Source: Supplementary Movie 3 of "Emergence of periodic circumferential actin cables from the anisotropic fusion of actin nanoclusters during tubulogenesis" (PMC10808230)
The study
The authors film actin beneath the apical (lumen-facing) membrane of tracheal tube cells in Drosophila embryos, while the tube lumen is widening, and combine this with genetic manipulation and computer simulation to ask how the actin there becomes organised.

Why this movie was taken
It is one of a pair of fast, close-up recordings of a small area of the apical cortex at two time points in stage 15 embryos; this is the later one, labelled 0 min by the authors (the other is -40 min). Living, otherwise unmanipulated embryos express lifeact::GFP, which labels F-actin, in tracheal cells (btl>lifeact::GFP). Airyscan confocal; each frame is a maximum projection of three sections 0.3 µm apart, taken every 0.32 s. Left: fluorescence, brighter means more actin signal. Right: the same area binarized, white being signal above a local threshold. Each square is 2.16 µm per side; scale bar 0.5 µm. The printed clock runs from 0 to 31 s. In the paper's analyses the vertical axis is the tube circumference and the horizontal axis its length; this is presumably also true here, but is not labelled.

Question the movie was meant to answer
How do the shape, position and contacts of the cortical actin signal change over about half a minute, and does direction matter?

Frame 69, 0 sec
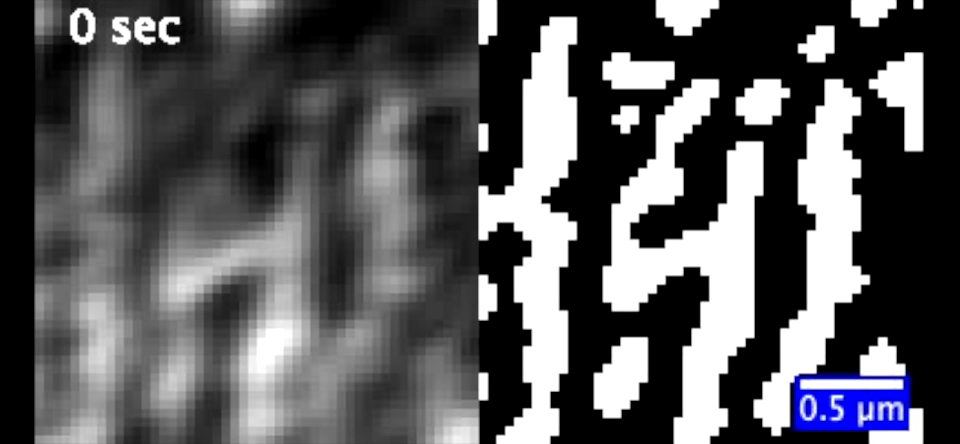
The tracheal tube is a single-layered epithelium whose cells face the lumen with their apical membrane, and a thin F-actin cortex lies directly beneath that membrane. From other work, this cortex turns over through nucleation, severing and crosslinking and is moved by myosin II. In the trachea it later forms regularly spaced circumferential cables, which depend on the formin DAAM and prefigure the taenidial ridges of the cuticle that keep the tube open. The recording asks how short actin assemblies become such an array as the lumen widens: whether they move, merge and split, and whether they do so more readily along one axis.

At this moment the cortex already has a direction but is not yet a set of finished cables. Lifeact::GFP marks several elongated actin assemblies running roughly along the presumed circumference, the longest spanning much of this 2 µm patch. They are uneven in brightness, so filament density probably varies along each one. Order is incomplete: an oblique bridge joins two neighbouring assemblies, a side branch leaves another, and short isolated clusters lie between them. Strip widths of about 0.2 µm are close to the resolution limit, so each may contain many unresolved filaments. A single frame cannot show whether these contacts are stable links or passing encounters.

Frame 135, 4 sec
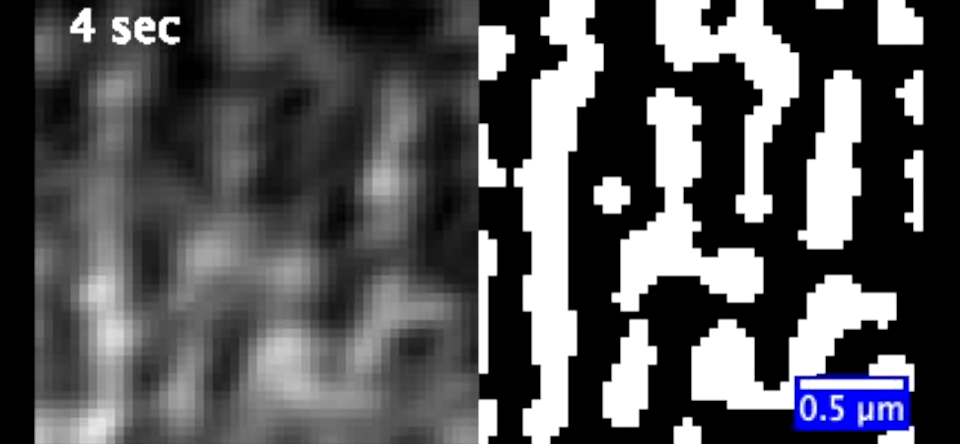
The cortical actin keeps its circumferential bias and its main cross-connection over the first 4 s, while individual contacts flicker around them. One long assembly stays on its line; gaps at about 1 and 2 s close within one or two acquisitions, so they are probably local dips in signal. The assembly on the opposite side reads as an isolated rod at 4 s, but it was continuous in the previous acquisition and had opened and closed several times along the same line. This parting is therefore not yet evidence that it has come apart.

The oblique bridge drops out at about 1 s, holds for some 2 s, and is only partly present at 4 s. That makes it a recurring junction, neither a fixed link nor a single passing encounter. Acquisitions a second apart resemble each other almost as closely as neighbouring ones, so much of the fastest change is probably measurement noise crossing the threshold. Short filament groups bending or exchanging crosslinks may add real movement, which these frames cannot separate.

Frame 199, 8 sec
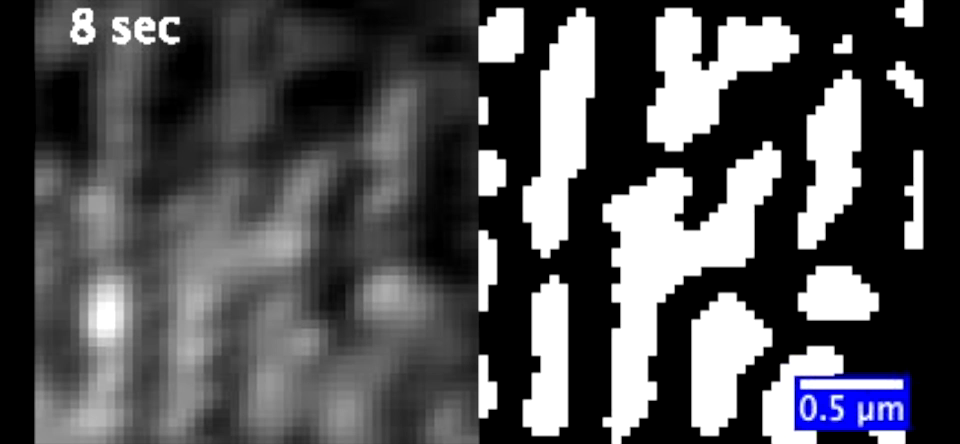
The central actin is held together off-axis more reliably than along its lane in these 4 s. The oblique bridge between the two central strands is continuous in every acquisition from about 4.5 to 8 s, and the arm seen at 8 s is its upper end, so this junction is now a persistent one. The short rod below it rejoins at once and stays joined. By contrast, the other lower-central strand loosens from the bridge after about 6 s, and the link to the segment above forms and breaks repeatedly. Crosslinking or branching could stabilise the oblique junction; neither is labelled here.

The flanking assemblies keep their lines but open gaps along them, the one opposite the long, steady assembly from about 7.5 s and the steady one at 8 s. The intense focus below the latter gap lies in a stretch that was already bright at the start and shows no clear net gain when neighbouring acquisitions are combined. It therefore gives little support to myosin-driven compaction or new nucleation there. Whether these gaps are true breaks depends on whether they reseal.

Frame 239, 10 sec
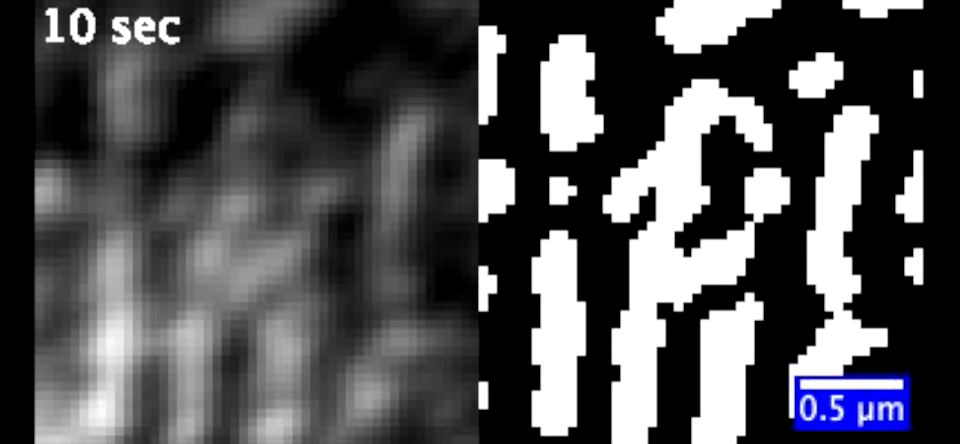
The cortical actin keeps its circumferential lanes and its oblique central junction while end-to-end continuity weakens. The gap in the long, steady assembly reseals in the next acquisition, then gaps recur at shifting positions along the same line, and at 10 s a wider one holds a small actin island. Combining neighbouring acquisitions still gives a continuous but weaker strand there, so this is probably thinning rather than severing. The brightest stretch below stays in place; its apparent spreading and doubling last only one or two acquisitions and do not reveal how its filaments move.

The oblique junction is continuous in every acquisition, even as its upper tip nearly pinches off at 10 s. The lower-central strand, in contrast, is separate for most of the interval and joins the junction only briefly near 10 s. The central strand repeatedly meets and loses its upper segment. Thus aligned ends find each other often, but these contacts are not the longer-lasting ones here. All lanes have also shifted the same way by roughly 0.06 µm since the start, keeping their spacing, probably because the whole patch drifts.

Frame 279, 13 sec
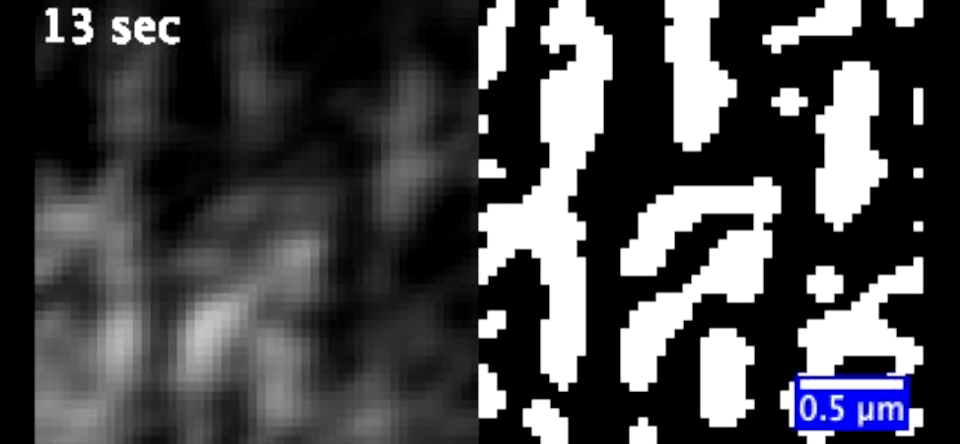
The central actin passes from a bridged pair of strands toward a more oblique arrangement as the patch begins to dim. Around 12 s the bridge drops out for two acquisitions and the central group reads as two nearly parallel circumferential strands. It then returns in a ladder-like form, and by 13 s the upper segment stands apart while two oblique strands cross the region below. Because the bridge had held through the preceding seconds, its brief loss is better read as weakening than as a lasting switch to lanes.

The displayed Lifeact signal falls by about a quarter, almost all after 12 s, so fading of the focus in the long, steady assembly is part of a general loss, not a transfer of actin to the central focus. Movement of the cortex out of the imaged depth or lower F-actin density could both cause it.

The flanking assemblies reconnect only now and then along their lines. The steady one rejoins its upper segment at 13 s and also carries a sideways branch, so circumferential alignment and off-axis links coexist.

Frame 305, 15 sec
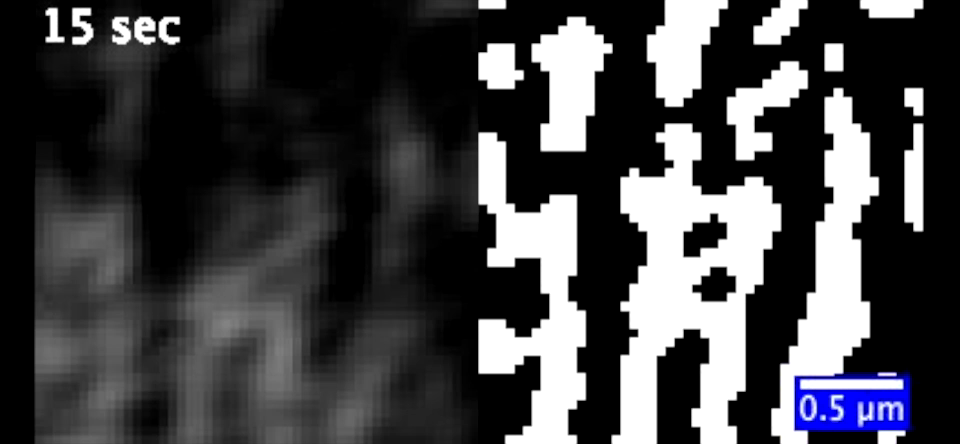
The cortical actin keeps its main lanes but becomes less orderly at the centre as its signal fades further. The displayed signal drops by another third in under 2 s, and more in the upper part of the patch, which fits the cortex tilting or moving out of the imaged depth, although lower F-actin density is possible. The central actin takes the form of an oblique body with two limbs running down along the presumed circumference. The slender strands at 14 s and the mesh with two openings at 15 s are single views of this arrangement; crosslinking and unresolved closeness would look the same.

The flanking lanes behave differently. The one opposite the long, steady assembly breaks up and is rejoined by 15 s along its own line. The steady assembly loses its upper segment soon after 13 s and stays parted, its gap dimming along with everything above it, so end-to-end contacts are not always restored quickly. Below that gap its sideways branch persists as an arch around a dark core, another off-axis structure that outlasts single acquisitions.

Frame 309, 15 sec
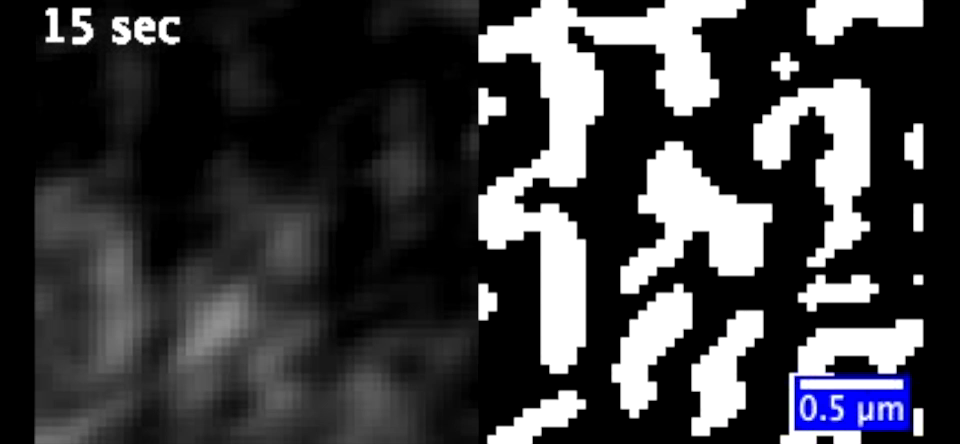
The cortical actin loses apparent lane continuity in this 0.3 s step, but probably little real order. Its displayed signal is now about a third of the starting level, and in this dim phase neighbouring acquisitions differ almost as much as those a second apart. Random scatter in a weak signal therefore probably dominates a single step. The central mesh reads as a forked cluster above two short oblique strands, yet its focus stays within about 0.05 µm of its last place. The assembly rejoined by 15 s fragments in the faintest signal.

The long, steady assembly, brighter below, still reads as a straight rod on its line, and its upper segment reaches toward it beside an oblique side strand without rejoining.

Speed alone does not identify a mechanism. With saturating profilin-actin in vitro, human DAAM1 supports roughly 570 subunits per second, enough for about 0.5 µm in one step (PMC6867828), while sliding and bending could also act this fast. None is resolved here.

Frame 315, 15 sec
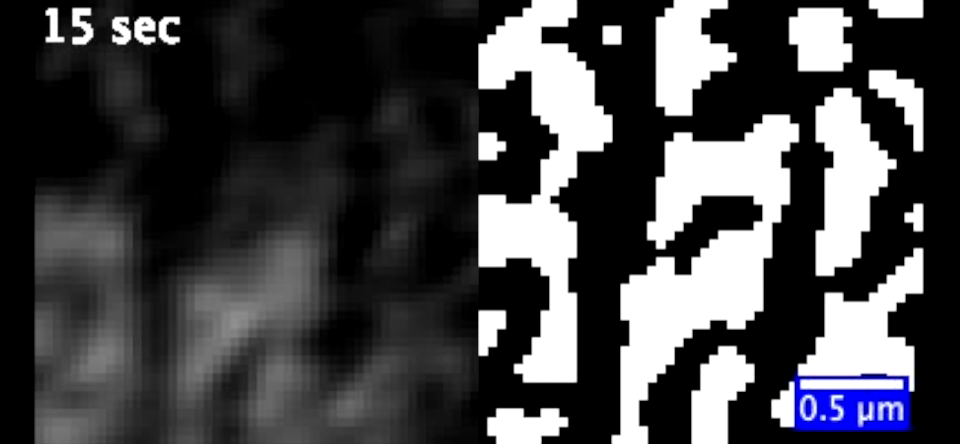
The cortical actin returns to a pattern close to that of the preceding second, which suggests that little was dismantled in the previous step. In the lane opposite the long, steady assembly, a circumferential rod reappears where the hooked piece and transverse bits were, on the same line. At the centre, the oblique body again links the upper cluster to one limb, while the other limb reads as a separate rod. Its focus becomes wider and slightly dimmer within about 0.1 µm of its former place, a change too small at this signal level to show whether filaments spread, overlapped or simply scattered in brightness.

The long, steady assembly meets its upper segment through a thin neck while its lower part appears bent sideways. With the signal still near two-fifths of its starting level, neither change can be taken as a lasting link or a true bend. What persists is the arrangement: flanking lanes on their lines and an off-axis central body between them.

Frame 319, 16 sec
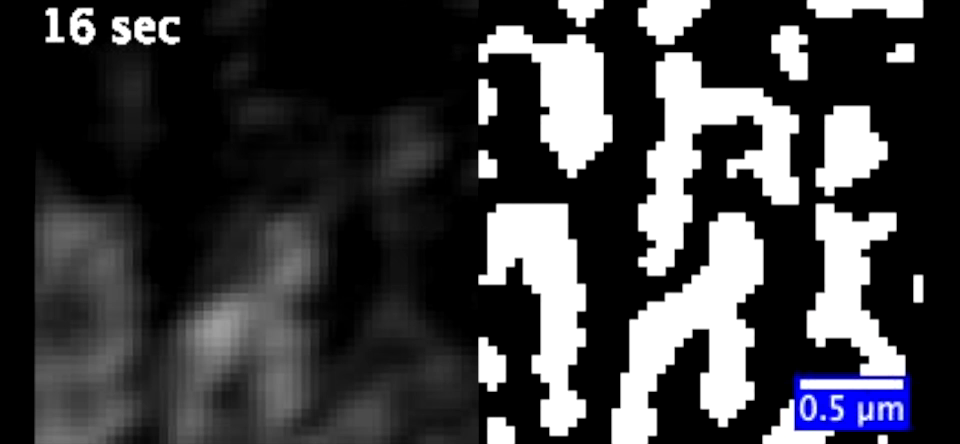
The central actin keeps its two-limbed oblique body, while strands around it appear and disappear in weak signal. At 16 s both lower limbs meet the body as a fork, as they have in most acquisitions since about 15 s, and the focus lies close to its position over the preceding second. Its return to a compact, bright form thus shows a stable dense site rather than filaments dispersing and regathering.

Above it, the upper central cluster reads as a long circumferential strand with a side arm. That region is among the faintest in the patch, and combining the last second or so of acquisitions leaves only a short upper segment and a small island there, so continuous new actin along that lane is not established. In the lane opposite the long, steady assembly the gap has moved along the same line; partner exchange could do this, but so could noise in a thin part of the lane.

The long, steady assembly lengthens below and loses the thin neck to its upper segment. That contact was therefore brief, while the lane itself remains.

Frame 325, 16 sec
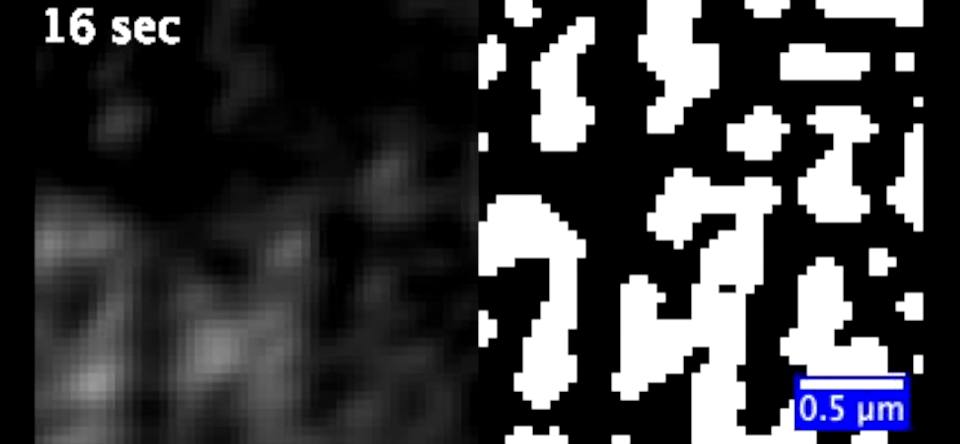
The cortical actin changes its apparent links again within one step, but the same larger structures remain. The long upper central strand is gone, leaving its top as a short segment, which weakens any reading of it as a real alignment. The oblique body still connects to both lower limbs. Its focus appears about 0.1 µm lower and slightly dimmer, a shift within the scatter of this dim period, so no transfer or regrouping of filaments can be inferred.

The clearest actin outside the centre is the arch at the upper end of the long, steady assembly. It surrounds a dark core and has been visible, with interruptions, for about 3 s. A sideways connection of this kind can therefore persist beside a lane, perhaps through crosslinking or branching of filaments, while the assembly itself stays parted from its upper segment.

In the opposite lane the gap shifts along the same line as the signal stays weak. The line is preserved; whether different filament groups occupy it from one moment to the next is not resolved.

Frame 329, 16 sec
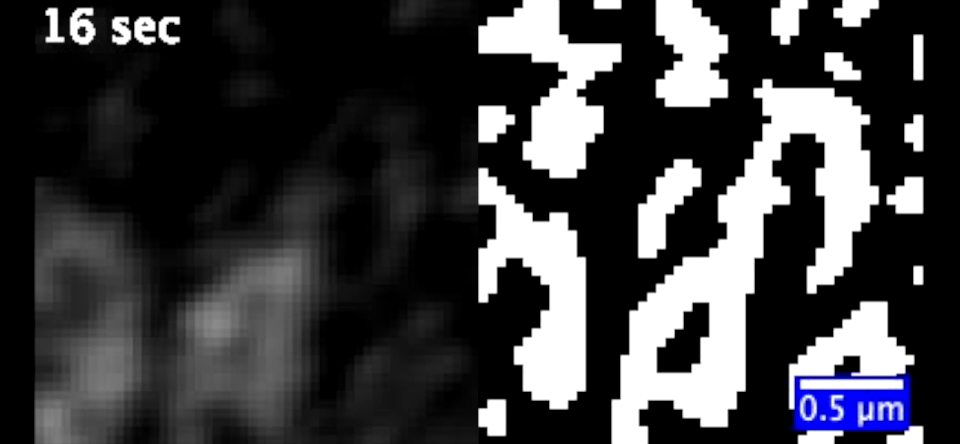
The oblique central body remains the main connected structure and now reads as an open loop between its two lower limbs. The limbs have flanked a darker slit since about 15 s, so the small opening is probably the same slit closed at its lower end, either by linked filaments or by signal that cannot be resolved at this spacing. The focus returns to its usual place on the body's flank, which again points to dense actin that holds its site.

Above, the body narrows and appears to arch into the opposite lane. When the last second or so is combined, a tapered tip does extend toward that lane but does not reach it, so the arch is at most a weak contact. A separate tilted rod beside it lies where only a faint island persists.

The long, steady assembly keeps its arch and its separation from the upper segment, with signal there now very low. The opposite lane reads as a longer strand on the same line. Overall, the off-axis centre and the circumferential flanks have both outlasted several rounds of apparent linking and parting.

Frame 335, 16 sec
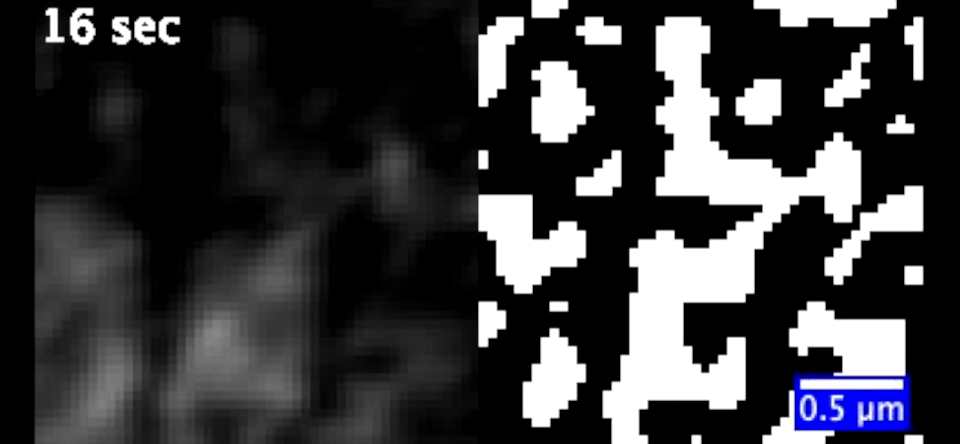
The cortical actin is now at its faintest so far, and the contacts read from one acquisition are least reliable. The displayed signal is about 30% of the starting level, and the upper half of the patch has lost much more than the lower half. In that faint region the upper central strand seems to lengthen by about 0.4 µm and turn sideways to meet the oblique body and the opposite lane. Noise, movement through the imaged depth and rapid filament growth or alignment could all give this; one step cannot choose between them.

The brighter actin gives a steadier account. The central body keeps its focus near the same place, although one side of its loop opens. The long, steady assembly breaks into a hooked upper piece and a lower rod, but dim signal remains between them, so thinning is more likely than severing. In the opposite lane only a short bright spot exceeds threshold on the usual line. Its loss of length alongside a general fall in signal does not require filaments to contract together.

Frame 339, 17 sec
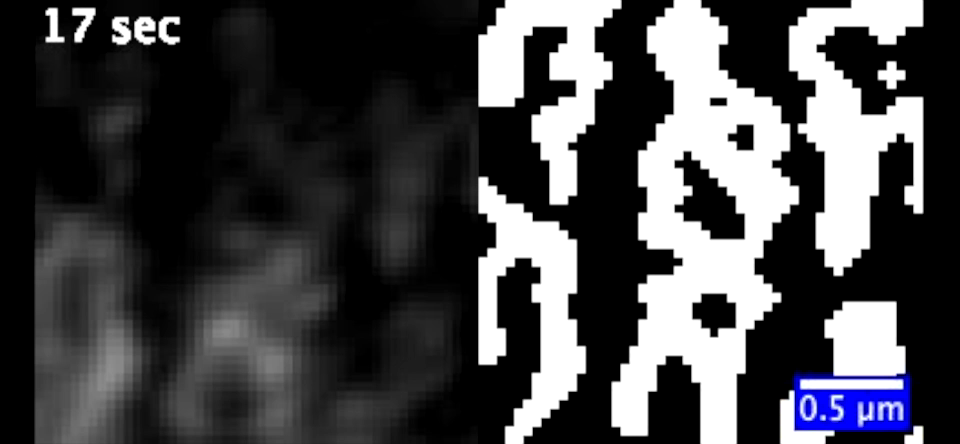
The cortical actin regains longer strands in all three regions in one step, although neither flanking lane is whole. The long, steady assembly rejoins its hooked piece to the lower rod, re-forming the arch with a long limb, which supports thinning rather than severing there; its upper segment remains parted. In the opposite lane a strand about 1 µm long replaces the short bright spot, but it too stays separate from the actin below it. Both recoveries follow the lines held before, so the actin probably remained just below threshold.

The central region reads as a mesh, with the oblique body linked upward around small openings and curved around a dark core below. That core lies between the two limbs seen over the previous seconds, so the curve probably shows the limbs meeting rather than a new ring.

Because strands lengthen everywhere while the overall signal hardly rises, widespread growth is not needed. Scatter in a weak signal or a small shift of the cortex through the imaged depth would act on all lanes at once.

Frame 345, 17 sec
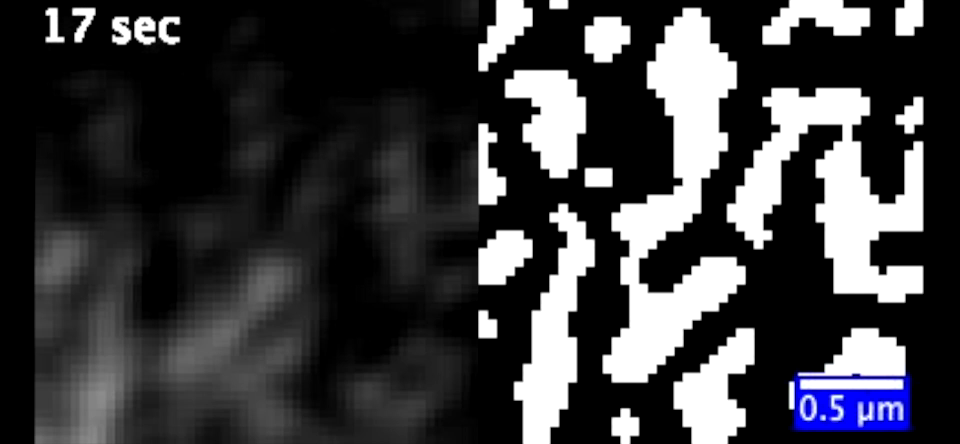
The cortical actin reads as separate strands again as its displayed signal reaches its lowest level so far, just under 30% of the start. The upper central actin appears as one tapering circumferential rod joined by a thin neck to an oblique strand about 0.8 µm long. The oblique strand follows the body that has occupied this place for about 3 s; only its links to the lower limbs have dropped below threshold. The loss of the curved actin and focus in this single faint acquisition is therefore weak evidence that filaments straightened or slid apart.

The long, steady assembly keeps a nearly straight limb, while the other side of its arch remains as a separate bright cluster, so the actin that formed the arch is still present although the join is not. Its upper segment shortens and stays parted.

The opposite lane keeps its line but gains sideways branches in very dim signal. Across the patch, then, position and overall arrangement are preserved while connections become unreadable, which fits a fall in detectable signal better than a coordinated release of crosslinks.

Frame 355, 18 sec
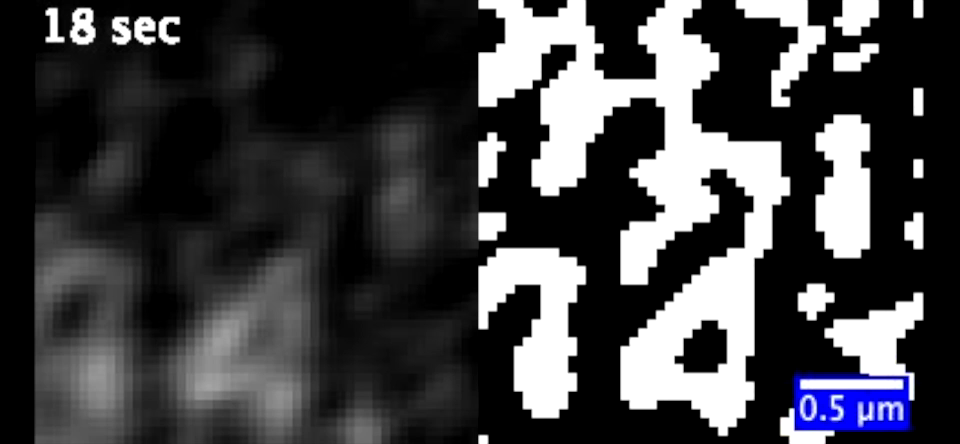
The cortical actin begins to recover its signal, and the same structures reappear as it does. By 18 s the oblique central body has both limbs and its small core again, in the place they held before the faintest moment, so they were not dismantled. The arch on the long, steady assembly also closes again around its dark core, which makes it a persistent or recurring off-axis link rather than a passing one.

The long, steady assembly's upper segment briefly extends to about 1.2 µm along its lane and then shortens, still parted from the rod below. At 18 s it is also bridged sideways to the upper central strand, and that strand to the central body. These connections lie in the weakest signal and may be only proximity.

The opposite lane sheds its sideways branches and reads as a compact circumferential rod in both acquisitions. Since all regions brighten together, return of the cortex to the imaged depth is a simple explanation, although a rise in F-actin density would look alike. Nothing here reports filament sliding or new crosslinks.

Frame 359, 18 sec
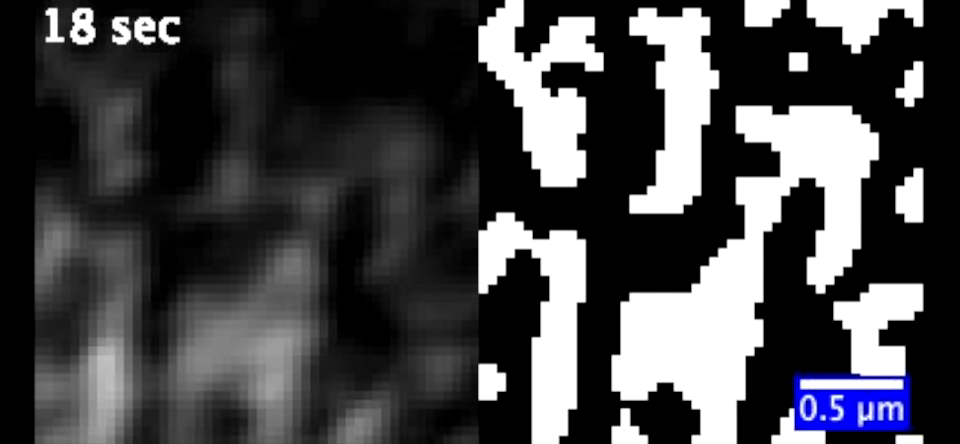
The central body keeps both lower limbs as the patch continues to brighten, while its upper end changes contact. The tip no longer meets the upper central strand and instead arches into the opposite lane. The body has tapered toward that lane for several seconds and reached it in a few single acquisitions, so this is probably a weak contact near threshold rather than a new partner; filaments moving a short way would look the same. The body also looks broader and its core fills, which at this spacing may reflect brightness changes rather than filaments splaying.

The upper central strand and the long, steady assembly's upper segment separate into two nearly circumferential pieces, so their sideways bridge lasted about one acquisition. The steady assembly keeps its arch, while its lower rod brightens and reaches the patch edge. This brightening accompanies a general rise in signal and need not mean local assembly.

Circumferential pieces and an off-axis body thus recover together. The dimming did not selectively remove sideways connections.

